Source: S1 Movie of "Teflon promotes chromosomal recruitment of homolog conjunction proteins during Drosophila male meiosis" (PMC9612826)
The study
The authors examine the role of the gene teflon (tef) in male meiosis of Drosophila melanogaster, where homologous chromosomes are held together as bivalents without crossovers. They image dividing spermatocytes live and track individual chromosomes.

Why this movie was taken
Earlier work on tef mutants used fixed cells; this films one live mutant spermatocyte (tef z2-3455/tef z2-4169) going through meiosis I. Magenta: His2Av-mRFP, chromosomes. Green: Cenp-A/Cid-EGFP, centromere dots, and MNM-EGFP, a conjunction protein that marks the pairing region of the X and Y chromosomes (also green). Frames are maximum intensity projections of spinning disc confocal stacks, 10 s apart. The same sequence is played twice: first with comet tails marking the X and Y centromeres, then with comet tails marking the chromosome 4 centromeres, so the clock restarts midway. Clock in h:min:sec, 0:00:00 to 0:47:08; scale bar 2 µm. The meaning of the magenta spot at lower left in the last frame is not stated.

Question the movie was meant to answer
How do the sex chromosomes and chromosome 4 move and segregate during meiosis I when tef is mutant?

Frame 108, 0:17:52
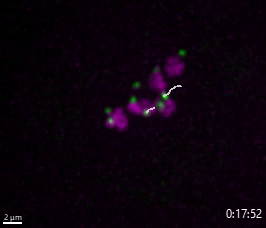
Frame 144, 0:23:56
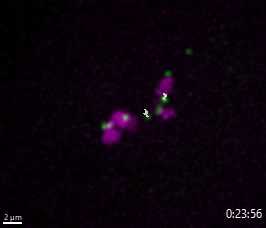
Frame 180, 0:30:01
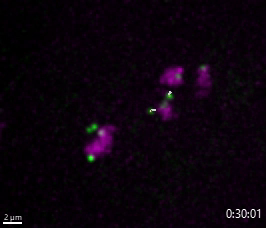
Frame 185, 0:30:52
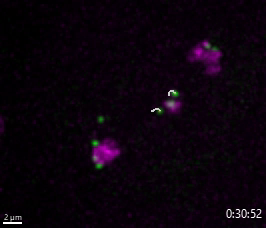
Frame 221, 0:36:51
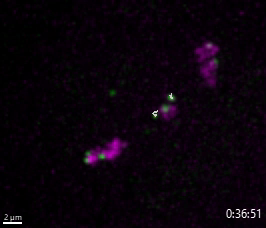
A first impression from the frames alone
Two separated fourth chromosomes meet and then travel in tandem to the other pole side along one off-axis route. Seen: about 13 µm apart near 23:00, one crosses to join the other by about 26:08. Both then move down the same flank, roughly 3.7 µm apart at 26:48, 3 µm at 28:10 and under 1 µm at 29:31. The homolog that had been furthest out at the upper side gives up that position. Two independent univalents need not switch together. Inference: a thin extensible DNA thread, a shared microtubule bundle, or a shared change in the spindle could coordinate them. DNA threads between achiasmate homologs are known in Drosophila female meiosis; none is visible here, and coincidence is possible.

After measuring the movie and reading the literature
Two unpaired fourth chromosomes re-meet, then share a route
In one mutant fly sperm-forming cell, the two copies of the tiny fourth chromosome separated to opposite ends of the spindle, came back together because one crossed over alone, and then both moved to the other end down the same side of the spindle; no link between them was visible, and whether they were coordinated could not be decided.

What could not be tested comes first: this is one event in 1 of 1 cell, microtubules were not imaged, nothing was cut, my tracks are two-dimensional, and no other movie has separable chromosome 4 centromeres. Cause is therefore open.

What is seen: the two fourth chromosomes lose their link at about 18 minutes and become univalents that jump between the spindle poles. The authors' own tails mark the same two dots. Their projected separation falls from 13.7 µm at frame 140 to 1.3 at frame 158, rises to 4.5 at 163-164, and falls below 1 µm at 174-177. The XY pair does not shift, so it is not drift.

The details weaken the idea of a travelling unit. The meeting comes from one chromosome alone: 9.8 µm while its partner moves 0.85. The departure is synchronous to about one frame, but the first then waits and the second follows more slowly. Velocities correlate at r about 0.4 (p = 0.067), which leans towards coupling, but only through that start (r = -0.08 without it). The flank is not special to the joint trip: 3 of 3 measured fourth-chromosome passages use it, including a solo climb 0.1-0.7 µm from the same chromosome's later descent, while 3 of 3 hand-picked autosome passages run nearer the axis. The two descents are not identical: the follower runs up to about 1 µm further out. One fourth also made excursions while the other stayed at the upper side, and later they part again, both finishing in the lower group.

Chromatin signal between the dots is no higher than beside them. A faint green excess shrank as dot spill was excluded and was gone at the widest margin; the same measurement sees the much thicker XY link. A very thin thread is not excluded.

My reading, at about 60%, is independent univalents using one flank and starting together by chance. Published excursion rates from mnm mutants, spread over an assumed 24 minutes, give about 5-9% per jump, which is low for one jump but came from an event picked after looking. A shared fibre releasing two neighbouring kinetochores is the main rival; a large autosome switched the same way about 30 seconds before.

The source paper already plots the episode: Fig 1C its distances, Fig 1D the solo burst and then the double burst. Its text describes jumping back and forth and does not, in the passages I found, discuss coordination. The nearest other paper I opened shows oocyte X homologs crossing, rejoining and moving together, with threads. What remains beyond print is a remark on one shared flank and one coincident start.

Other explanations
1. Shared local microtubule attachment or release. About 28%. For: 4a and 4b are about 1.3 µm apart (2D) just before leaving, leave together and use the same flank; a large autosome switched from upper to lower at frames 155-157, about 30 s earlier. Against: the other upper autosome did not go; speeds differ; 4a runs up to about 1 µm further out. Untested: microtubules not imaged.
2. Elastic thread or residual conjunction between the homologs. About 9%. For: the paper infers residual autosomal conjunction in tef mutants, though for bivalents before splitting; oocyte achiasmate homologs have threads; the pair stretches to 4.5 µm and closes. Against: no red ridge between the dots (12.3 on the line, 11-13 beside it). Green at margin 6 px is 1.7 on the line, 1.0-1.4 beside it and 0.7 in the away-from-partner control: a small excess towards the thread, which I read as dot spill because it is gone at margin 10. The same measurement sees the XY link (red 78-93 near the line, 12-16 at its far edge). That control is thick and bright, so a very thin thread is not excluded. 4b crossed 9.8 µm without moving 4a.
3. Identity swap or projection overlap. About 3%. The authors' tracks agree with mine, but labels could be exchanged at the 26:08-26:18 or 29:20 contacts, where dots are 0-1.3 µm apart. Both dots leave the upper side either way.

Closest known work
Nearest: PMC9612826 (source, opened in passages; Fig 1 viewed): the same event in the same cell, plotted as distance and velocity. Left over: the shared flank and a remark that the starts coincide.
PMC2615114 (opened in passages): achiasmate X homologs in oocytes cross the spindle, rejoin and move together, with heterochromatic threads, also between fourth chromosomes. Similar choreography; differs in sex, chromosome filmed, spindle and visible threads.
PMC5957430 (opened in passages): mnm and tef univalents; seven excursions per kinetochore pair in mnm; no homolog-homolog coordination in the passages read.
PMC6538143 (opened in passages): mnm/snm rescue lines with chromosome 4 univalents at M I start.
PMC7405647 and PMC8218814 (search summary only): crane-fly anaphase tethers, another stage with separating partners.

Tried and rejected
Automatic teal-marker tracking failed in the crucial window because one marker is faint there, so spots were linked by hand and checked against the authors' tails. A first thread profile showed a green ridge (3.4 against about 1.4); it fell to 1.7 at margin 6 and was gone at margin 10, so I rejected it as dot spill. A thread test in the quiet period (frames 476-536) was discarded: the automatic track sticks from about frame 510 and the background slopes. Flank use was compared with three autosome passages chosen by hand, not a blind sample. Full autosome tracks as a null were not made because of ambiguous crossings. All my distances are 2D projections, so a shared flank in projection could differ in depth.

